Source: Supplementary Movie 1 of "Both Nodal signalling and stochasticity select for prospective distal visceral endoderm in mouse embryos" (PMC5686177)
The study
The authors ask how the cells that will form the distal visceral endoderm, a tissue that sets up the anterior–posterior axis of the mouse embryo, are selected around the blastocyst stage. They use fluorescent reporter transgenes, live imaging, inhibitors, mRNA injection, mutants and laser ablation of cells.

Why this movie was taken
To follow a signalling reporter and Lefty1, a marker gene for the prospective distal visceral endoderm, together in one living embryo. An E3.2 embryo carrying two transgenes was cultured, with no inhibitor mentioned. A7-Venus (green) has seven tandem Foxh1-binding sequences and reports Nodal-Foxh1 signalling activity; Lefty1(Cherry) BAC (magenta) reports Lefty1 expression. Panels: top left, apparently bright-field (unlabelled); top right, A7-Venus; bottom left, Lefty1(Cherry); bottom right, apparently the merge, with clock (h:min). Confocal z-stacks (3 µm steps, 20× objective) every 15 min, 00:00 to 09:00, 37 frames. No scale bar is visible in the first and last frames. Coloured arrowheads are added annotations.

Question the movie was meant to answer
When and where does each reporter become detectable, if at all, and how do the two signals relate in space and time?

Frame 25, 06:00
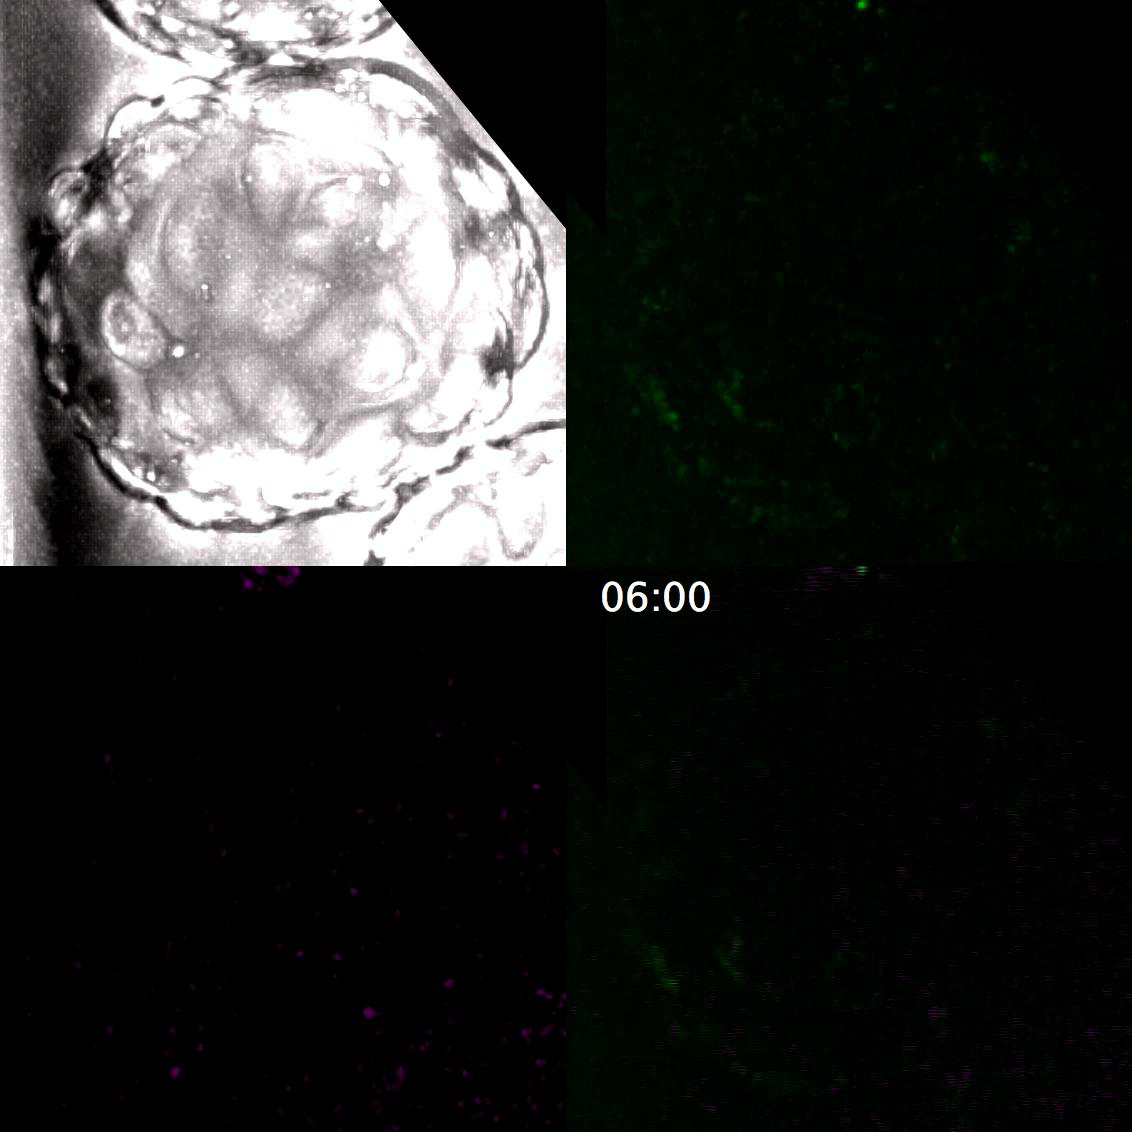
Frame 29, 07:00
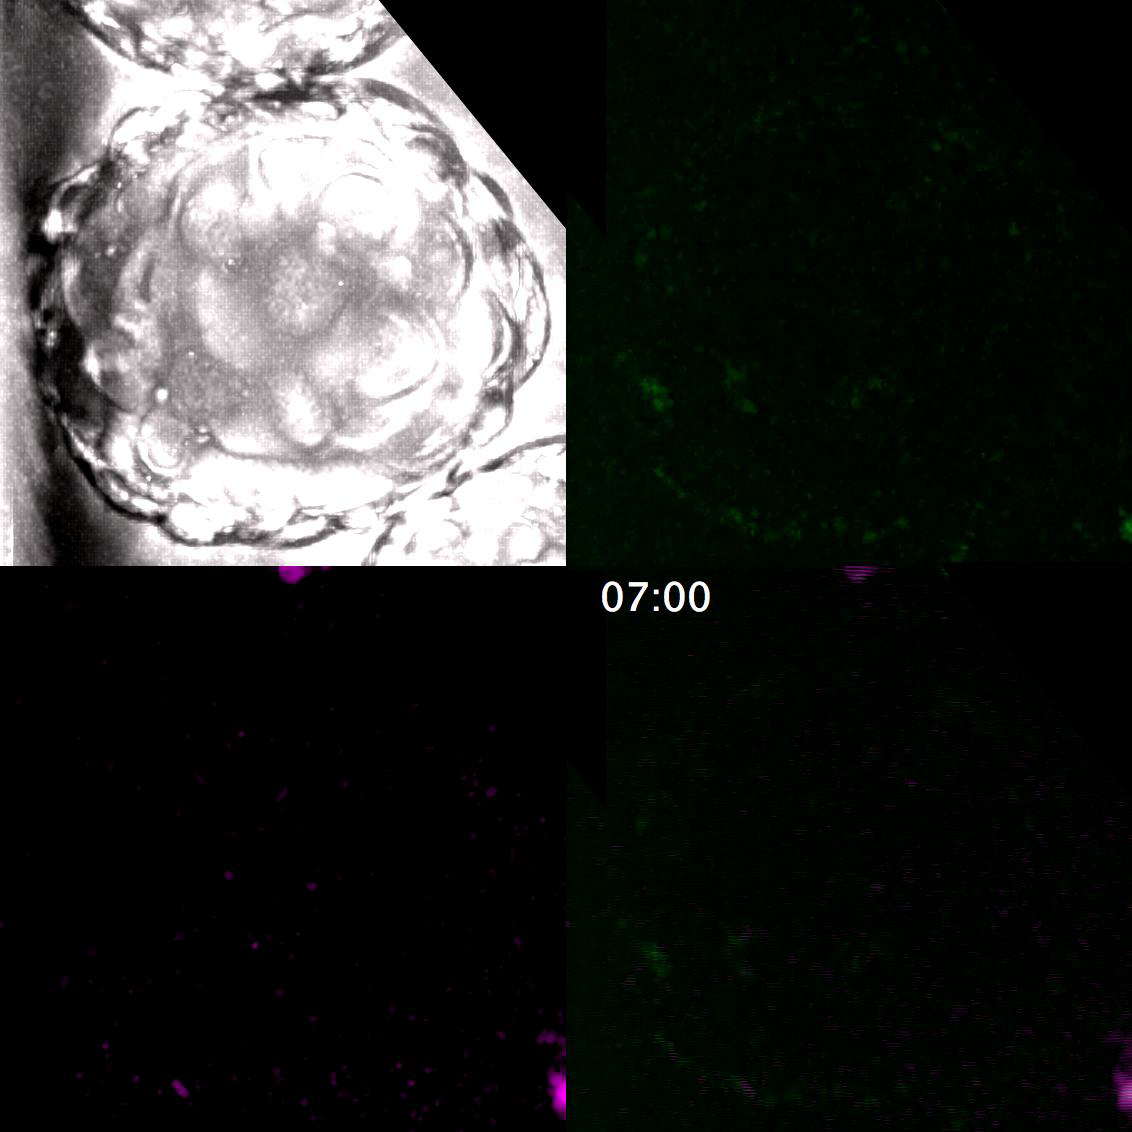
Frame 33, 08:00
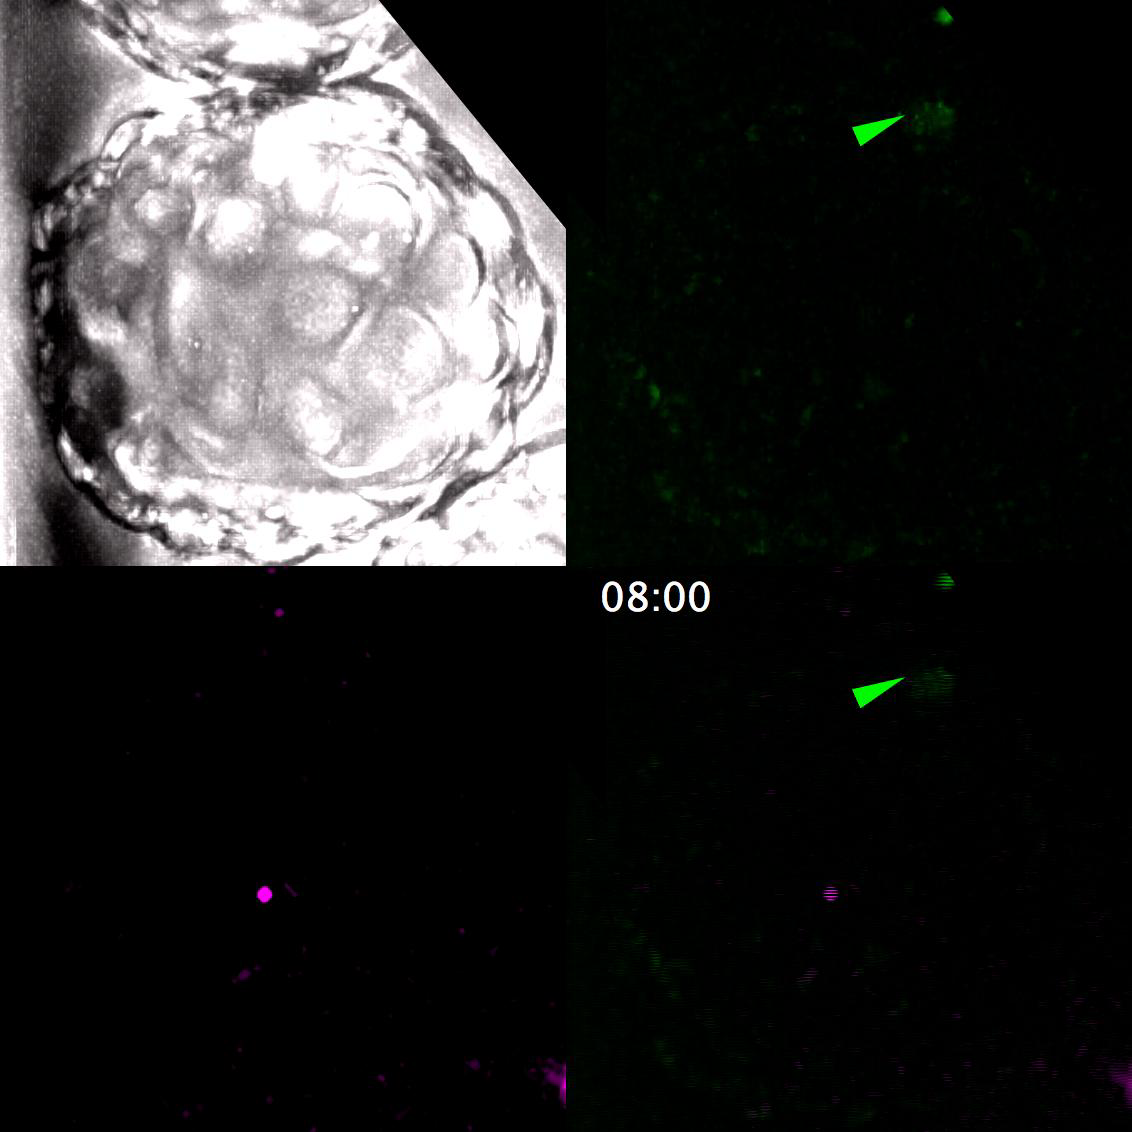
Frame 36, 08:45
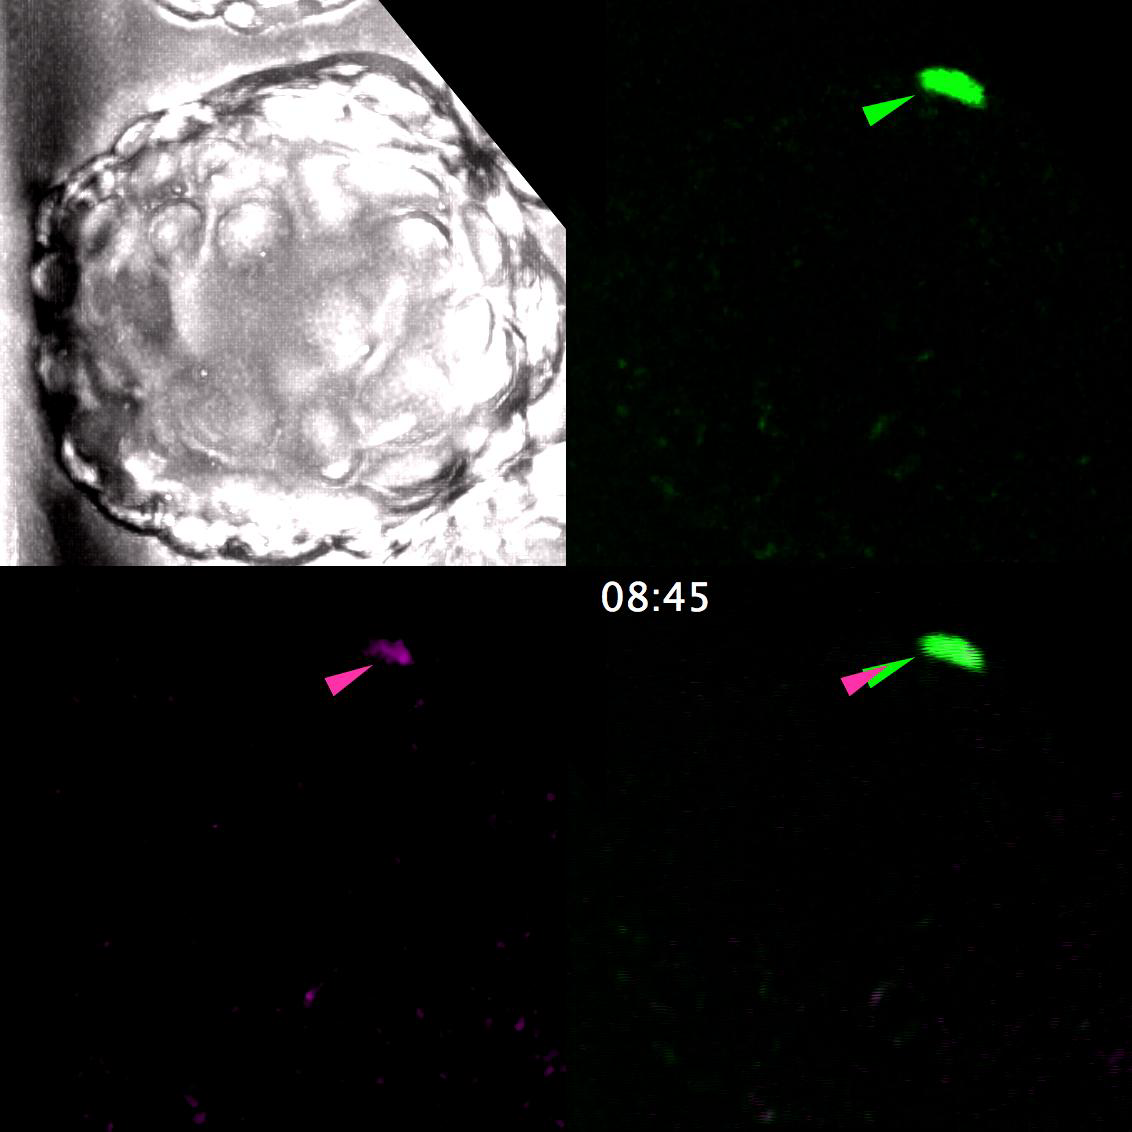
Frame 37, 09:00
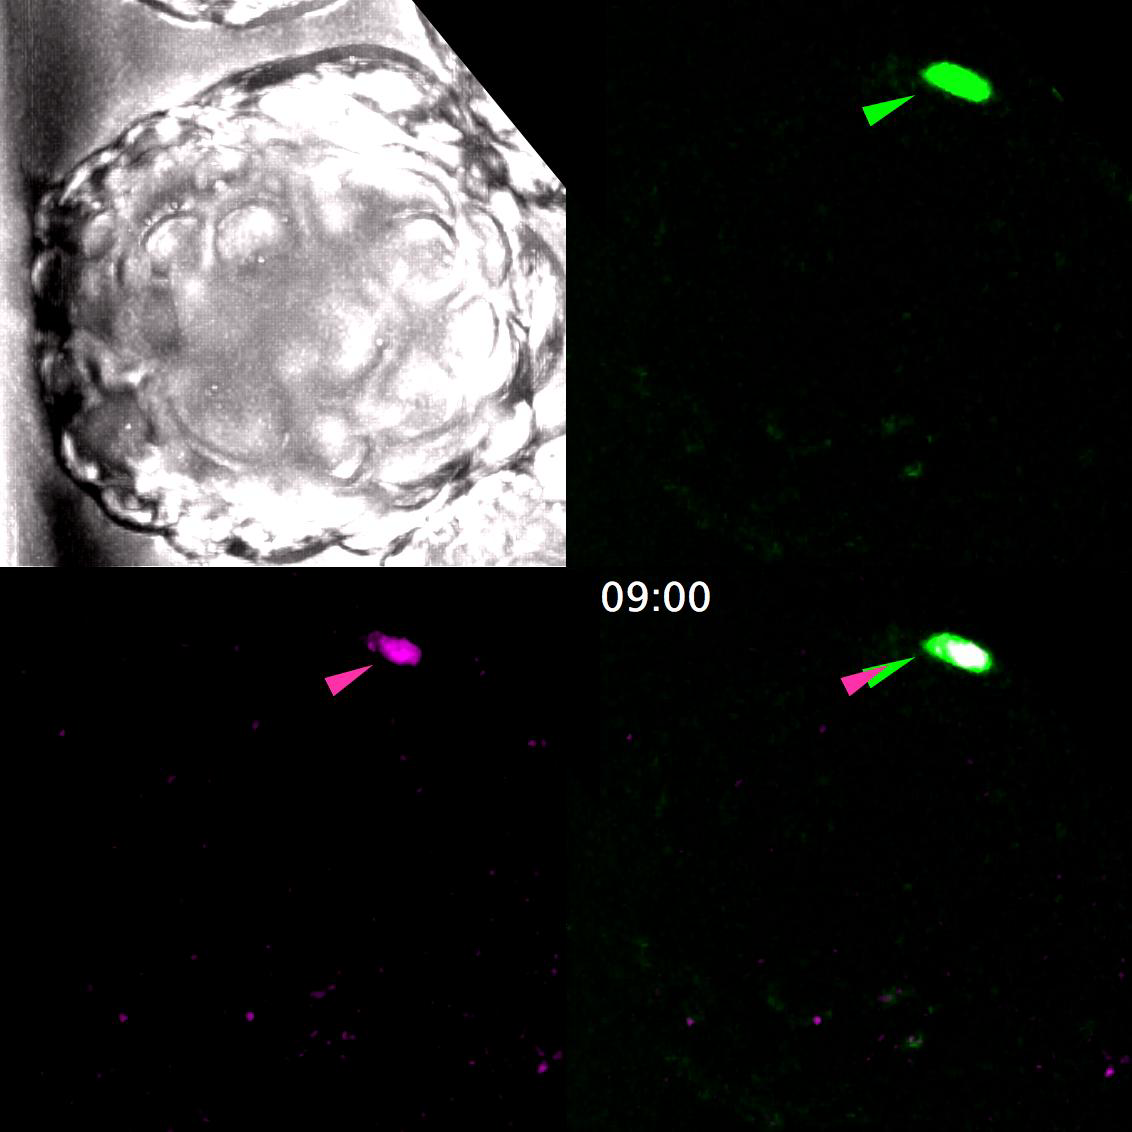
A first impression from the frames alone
Abrupt Venus step after about 45 minutes of weak, nearly flat signal. Seen: the signal is faint from 07:15, little changed between 07:45 and 08:00, then jumps more than fourfold on the display by 08:15 and nears saturation by 08:45. Established: Nodal has a Foxh1-dependent autoregulatory enhancer, and a stable reporter integrates promoter activity. Inference: a plateau followed by a jump suggests a threshold or self-amplifying switch more than steady accumulation. However, the signal changes shape in the same interval, so a cell turning or moving into a better plane is an equally good explanation.

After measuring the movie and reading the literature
Nodal reporter jumps fivefold; cause cannot be told
In the one responding cell of one mouse embryo, a reporter of Nodal signalling rose unevenly, dipped, and then brightened about five-fold within 15 minutes, but the movie cannot tell a sudden change in gene activity from a smoother rise with one under-read image, and it does not test self-amplification.

One cell in this blastocyst turns on a Nodal-Foxh1 reporter and then Lefty1. The first reader saw a flat, weak phase followed by an abrupt jump, and suggested a threshold or self-amplifying switch.

The test that matters most went against my own first reading and is given first. I had proposed a smooth onset with one low image. Simulating smooth rises with noise taken from spots in the inhibitor movie, a step as large as this appears in at most 1.5% of runs; a slow-then-fast rise gives it in 14-21%. Ordinary noise therefore does not explain it. Yet the models cannot be separated: AIC favours the kink, small-sample AICc favours a plain exponential, and there are seven points.

What is seen, in 1 of 1 onset: summed Venus of 21k, 54k, 35k and 181k at 07:30, 07:45, 08:00 and 08:15. The step is 4.8-6.3-fold at every threshold tried. The 'flat' phase is not: signal more than doubles, then falls by a third. There is no gain jump or embryo shift, but the cell changes from round to elongated and moves in that interval. A fall is unexpected for a stable reporter (established knowledge), so under-reading at 08:00 remains plausible, and skipping that frame leaves a 3.3-4.0-fold rise over 30 minutes. Against it, the 07:45 cell is equally round and not low.

After 08:00 the increments are near constant (+143k, +115k, +124k), with clipping as a caveat. That does not show feedback, and does not exclude a switch that has already finished. Movie 3 is no precedent: its seven-fold steps start at the detection floor, and from visible signal no step exceeds 2.4-fold (0 of 10). No other movie offers an uninhibited A7-Venus onset.

The paper calls the cell positive at 8.25 h and shows 8:15 and 9:00. It draws a Nodal threshold (Fig. 7c) and supports self-enhancement with enhancer deletions, but plots no kinetics; Supplementary Fig. 3a is an endpoint. Nearest outside work establishes autoregulatory Nodal enhancers and synthetic Nodal feedback. What is left as new is one cell's uneven time course.

Verdict: a real five-fold step, cause undetermined. A sharp rate change is somewhat favoured (45%), a cell-specific dip on a smooth rise is close behind (35%), a self-amplifying switch 10%, and turning alone 10%. Faster, unsaturated volume imaging with a constitutive nuclear marker in many embryos is needed.

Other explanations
1) Smooth rise with a cell-specific under-reading at 08:00 (rounding, position, division), about 35%. For: a stable reporter should not fall (established knowledge, stability not measured here); the cell is round at 07:45-08:00 and elongated from 08:15; omitting 08:00, a logistic leaves rms 3.0k and predicts 96k there instead of 36k. Against: the shortfall (0.37 of prediction) is below the lowest Movie 2 spot ratio (0.40 of n=187; range 0.40-2.96) and rare under simulated noise; the 07:45 frame is equally round yet not low; no independent marker shows an under-reading.
2) Self-amplifying Nodal switch, about 10% (one possible cause of the kink, untested). For: step size; Nodal autoregulation is known. Against: increments do not grow afterwards, though clipping could hide some growth and a finished switch would also give a constant rate; Nodal was not imaged.
3) Turning or a better plane explains the whole step, about 10%. For: shape changes and 17 px movement coincide. Against: legend and figure say z-stack; area changes little while peak rises 4.7x; signal keeps rising. Projection type is not stated, so not excluded.
4) Gain or embryo-wide drift: not supported at this step.
Mitotic pause then resumed transcription sits within 1; no daughter is resolved and there is no nuclear marker.
Needed and not possible here: unsaturated volume sums, constitutive nuclear reporter, faster sampling, more embryos, enhancer mutants.

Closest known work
Nearest: PMC5686177 (source, opened): same cell and a threshold plus Nodal self-enhancement model. Left as new: only the measured uneven time course of 1 cell.
PMC4068991 (passages opened): ASE as a Foxh1-Smad2,3 autoregulatory Nodal enhancer and an HBE-to-ASE shift that amplifies Nodal; blastocyst reporters, but no single-cell onset trace in the passages read.
PMC6303393 (passages opened): (f2)7 reporter with synthetic Nodal feedback in HEK293 cells; initially about 10% positive, randomly placed; different system.
PMC8789905 (passages opened): transcriptional relay of live-tagged Nodal in human gastruloids; different stage.
PMC4670986 (search opening only): embryo-autonomous A-P axis.

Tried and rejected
Withdrawn from my first draft: 'artefact', and 70% for an ordinary onset plus one low frame (a check went against it). Also withdrawn: using Movie 3's 7x first steps as precedent, because they start at the detection floor (peaks 22 and 25) whereas here the start is visible (53).
First segmentation included the arrowhead in frames 32-33 and was discarded. Arrow-free boxes may still cut a little of the cell's left edge in frames 32-33 (column profiles), so the step could be slightly overstated. Direct green/merge pixel ratios failed through misregistration; quantile map used. Frame 37 merge display differs and was dropped.
Movie 2 spot ratios depend on linking: maximum 4.73x for peaks with loose linking, 2.96x for integrated spots; the looser figure would come close to the step seen here. These spots are smaller and may be autofluorescent, so noise levels are a proxy.
Cherry is near zero at 08:00 and 08:15, then 43k, 97k and 217k: it does not test the Venus step. Movie 4 has no clean onset in the frames viewed.

